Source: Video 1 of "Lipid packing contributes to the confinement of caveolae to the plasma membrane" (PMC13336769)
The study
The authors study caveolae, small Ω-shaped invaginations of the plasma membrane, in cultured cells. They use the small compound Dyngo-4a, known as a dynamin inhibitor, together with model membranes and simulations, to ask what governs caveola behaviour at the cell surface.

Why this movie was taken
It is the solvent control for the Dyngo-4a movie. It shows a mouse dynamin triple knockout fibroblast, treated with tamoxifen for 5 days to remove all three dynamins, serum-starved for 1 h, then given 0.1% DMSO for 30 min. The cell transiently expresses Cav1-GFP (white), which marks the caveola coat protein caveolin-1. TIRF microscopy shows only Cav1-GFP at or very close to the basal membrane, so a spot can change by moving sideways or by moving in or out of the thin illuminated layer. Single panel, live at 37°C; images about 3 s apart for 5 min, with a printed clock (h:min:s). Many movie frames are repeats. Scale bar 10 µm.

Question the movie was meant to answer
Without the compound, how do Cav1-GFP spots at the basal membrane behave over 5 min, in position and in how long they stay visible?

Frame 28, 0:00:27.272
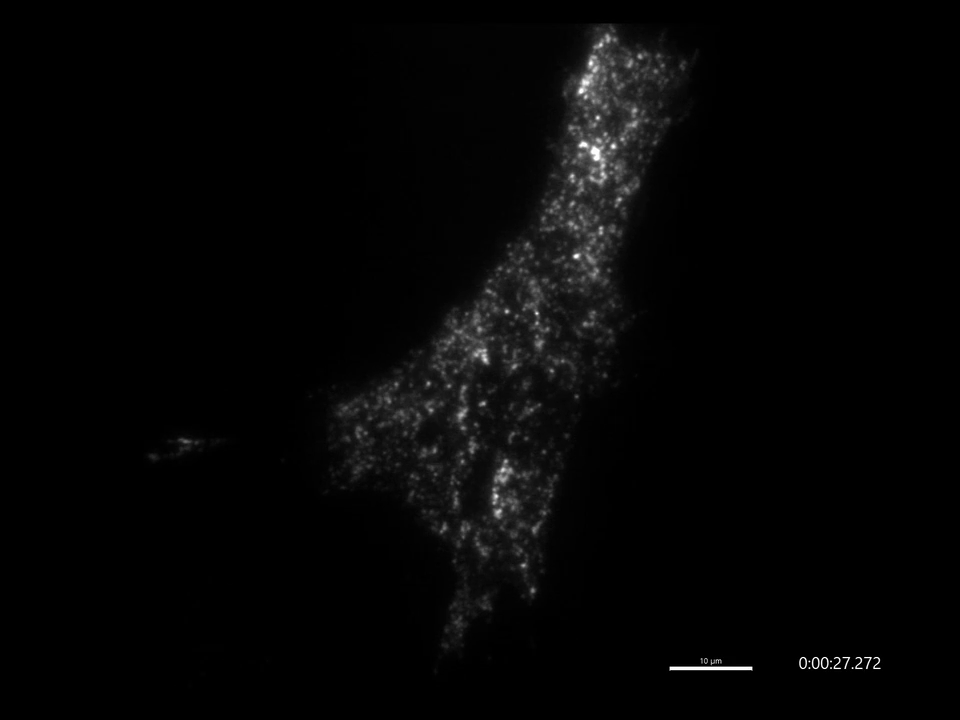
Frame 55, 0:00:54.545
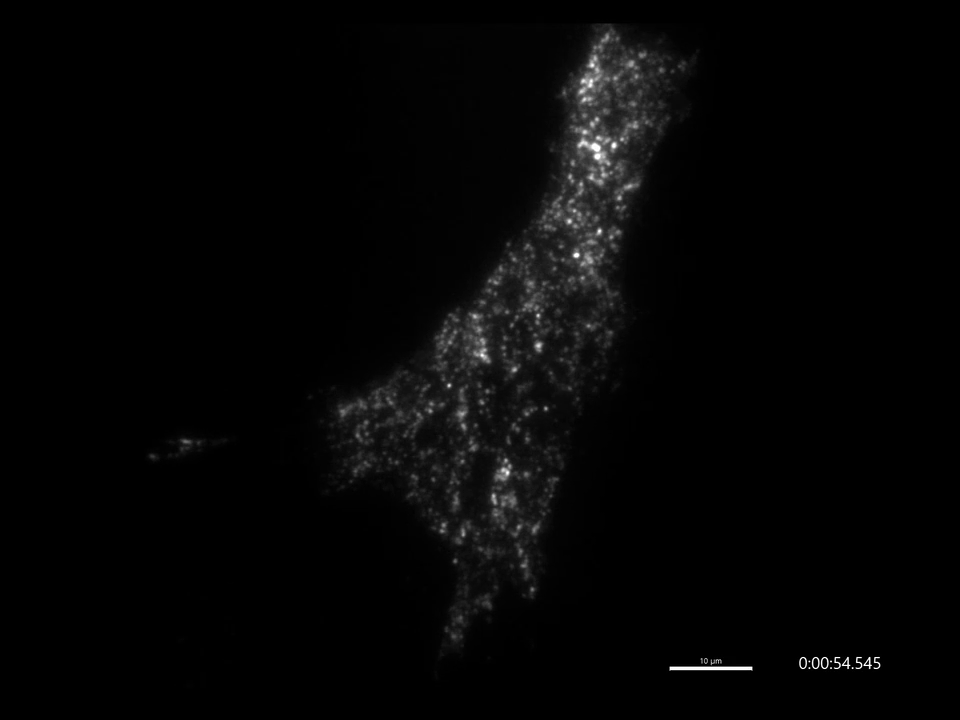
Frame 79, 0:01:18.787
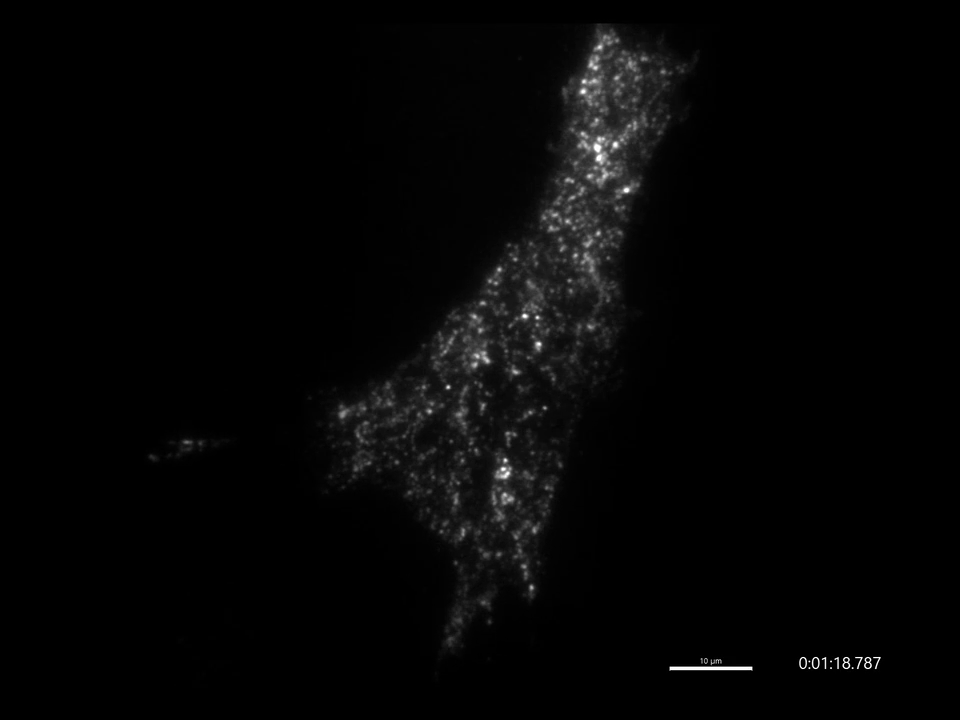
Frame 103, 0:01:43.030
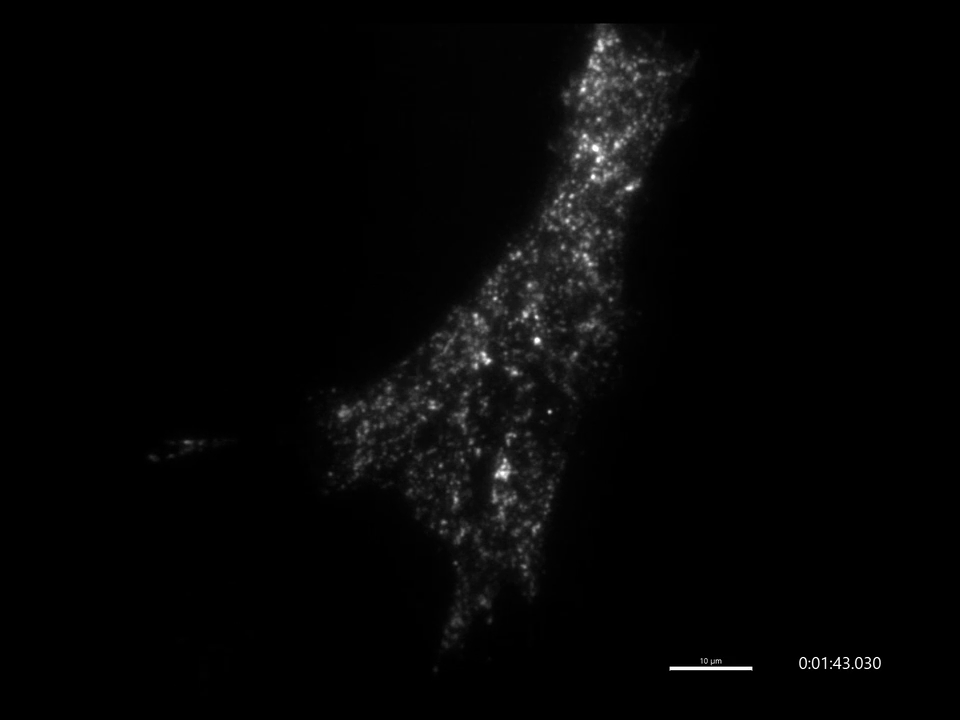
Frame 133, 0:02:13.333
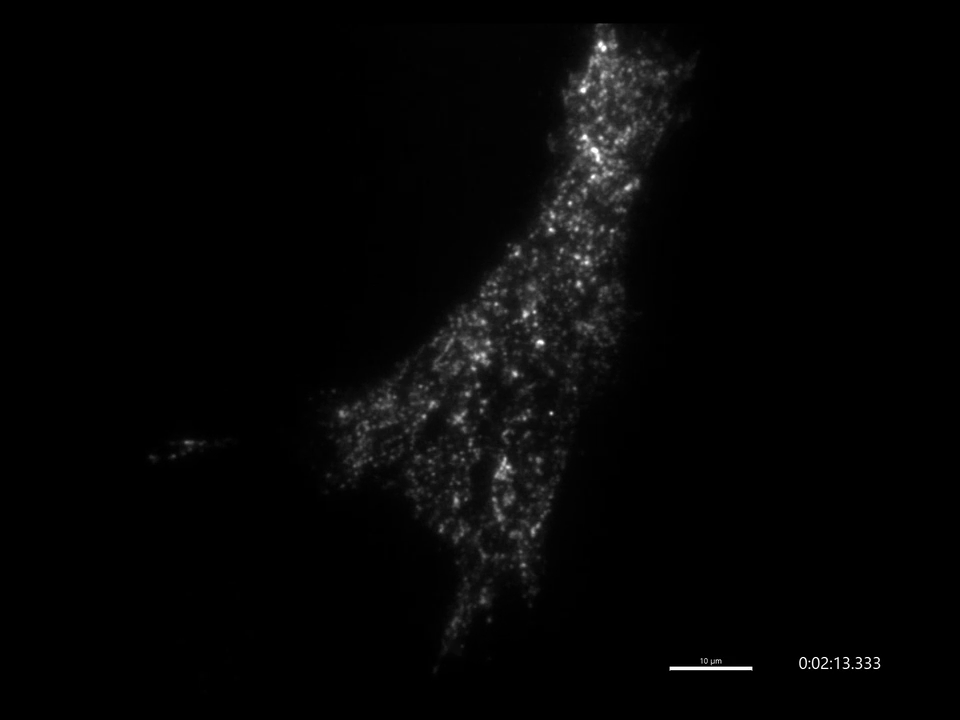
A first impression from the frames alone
One site repeatedly loses and regains a bright, shape-changing Cav1 assembly before going dim. Seen: bright Cav1 collapses to a streak by 0:09, is bright again around 1:12, 1:33 and 1:55, is very bright and compact at 2:22-2:34, then collapses by 2:43. Inference: this could be one retained endosome or tubule changing depth and shape, or a docking site used by successive carriers. The return to a streak each time favours a persistent structure. A preferred site would mean exchange is spatially programmed rather than random.

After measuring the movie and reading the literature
One membrane spot flickers, like many others nearby
In the one control cell filmed, a bright caveolin patch at the cell edge dims and brightens several times before disappearing, but at least 26 separate places in the same cell do something similar and most dimmings are partial, so it looks like ordinary caveola movement rather than a special docking site.

Retention and exchange cannot be told apart in this file: that needs two-angle TIRF, local bleaching or faster imaging. What follows rests on one site in one cell.

The movie asks how Cav1-GFP spots behave without the compound. The reader picked a patch on the right edge of the arm that comes and goes, and asked whether one retained body or a favoured docking site is responsible.

The patch is real. It fades by frames 10-16, is bright at 73-82, 94-106 and 115-139, brightest at 142-157, and gone by 163-166. The cell's mean brightness is flat, surrounding puncta do not follow it, and the edge is still when it jumps at frames 139-142; a weak correlation with edge position exists over the whole period. The description is too strong: two of four main dips are deep, and from frame 67 to 163 the signal never breaks at a moderate threshold. The first body sits about 1 um from the later ones and may be a different object. At the jump the surroundings do not dim, so light is added by depth change or arrival.

The reader's refuting test was whether other places return as often. They do: 26 to 48 separate places in this cell have three or more bright episodes; per position that ever became bright the share is 10-26%, depending on threshold. Two Dyngo-4a movies show almost none, so noise is not the source, but they hold only 2-3 new events each and cannot test site preference.

Returns exceed a density-matched chance model, 53 against 35, mainly at gaps of 6-30 s (28 against 11). In 21 of those 28 the place never fell below half the bright threshold, so most are partial flicker of something still present. With a dip below half required, 9 against 5.0 is within chance; stricter thresholds leave a small excess, 8 against 2.2 and 3 against 0.6, which goes against my reading. Gaps of 33-120 s are at chance and longer ones borderline.

The paper measures axial movement as track duration, plots what appears to be this cell in Fig. 1D and reports slow Cav1-GFP recovery after bleaching. I found nothing there on returns to a place. Short-range cycles of fission and fusion are established for caveolae, and their effect on TIRF tracks was predicted earlier.

Verdict: a real, ordinary example of known caveolar behaviour. Seen: the trace and the counts. Untested: depth, identity and mechanism.

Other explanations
1. Preferred docking site used by successive carriers, about 12%. FOR: abrupt rise at frames 139-142; overall returns 53 against 34.9 (range 25-44.5); small excess of deep-dip returns, 8 and 3 pairs. AGAINST: 21 of 28 short-gap returns are partial dips; no excess at 11-40 images; peaks wander up to 1 um.
2. Chance passage of unrelated puncta through a dense area (about 190 per image), about 23%; probably explains frames 1-10, about 1 um away. FOR: density-matched chance gives about two thirds of all returns. AGAINST: near-continuous signal over frames 67-163.
3. Local ruffling or lifting, about 4%. FOR: peak-edge rho 0.41, p 0.003. AGAINST: surrounding puncta rho -0.04; edge still at the main jump.
4. Noise, focus or display artefact, about 1%. AGAINST: flat cell mean; almost no returns with the same detector in 2 Dyngo-4a movies; definite focus in Methods.

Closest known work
Nearest, PMC7054752 (opened), review: caveolae undergo 'short-range cycles of fission and fusion with the plasma membrane'. Same: repeated surface association. Differs: no per-place return counts in the passages read.
PMC7239661 (opened): predicts more tracks in TIRF from caveolae staying close and undergoing rounds of scission and fusion. Same method. Differs: HeLa Cav1-mCh, track averages.
PMC3531403 (opened): states that TIRF showed stationary multi-caveolar structures and kiss-and-run; Exo70 puncta as possible docking sites overlap 20-30% of Cav1 structures. Differs: no repeated use of one site in the passages read.
PMC6605799 (opened): secretion hotspots next to focal adhesions. Differs: secretory cargo, no caveolin passage returned.
PMC9929934 (opened): Dyn2 depletion shortens surface duration; no passage on returning sites found.
PMC7939723 (opened), review: detachment and return of caveolar vesicles; rosettes.
Pelkmans and Zerial 2005 (kiss-and-run recycling of caveolae) is cited by these but not in the open set, so not read.
Left as new: only the per-place return counts in one dynamin knockout cell, which do not establish a new behaviour.

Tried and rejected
Uniqueness of the site: rejected, at least 26 places do the same. Lifting: no correlation with surrounding puncta, though a weak one with the edge. Re-gathering of streak material: annulus does not fall at the frame 139-142 jump. First return count in video 2 used too small a mask; redone. Short-gap excess as proof of site memory: rejected, 21 of 28 pairs are partial dips. Dyngo-4a movies as a test of site preference: too few new events.

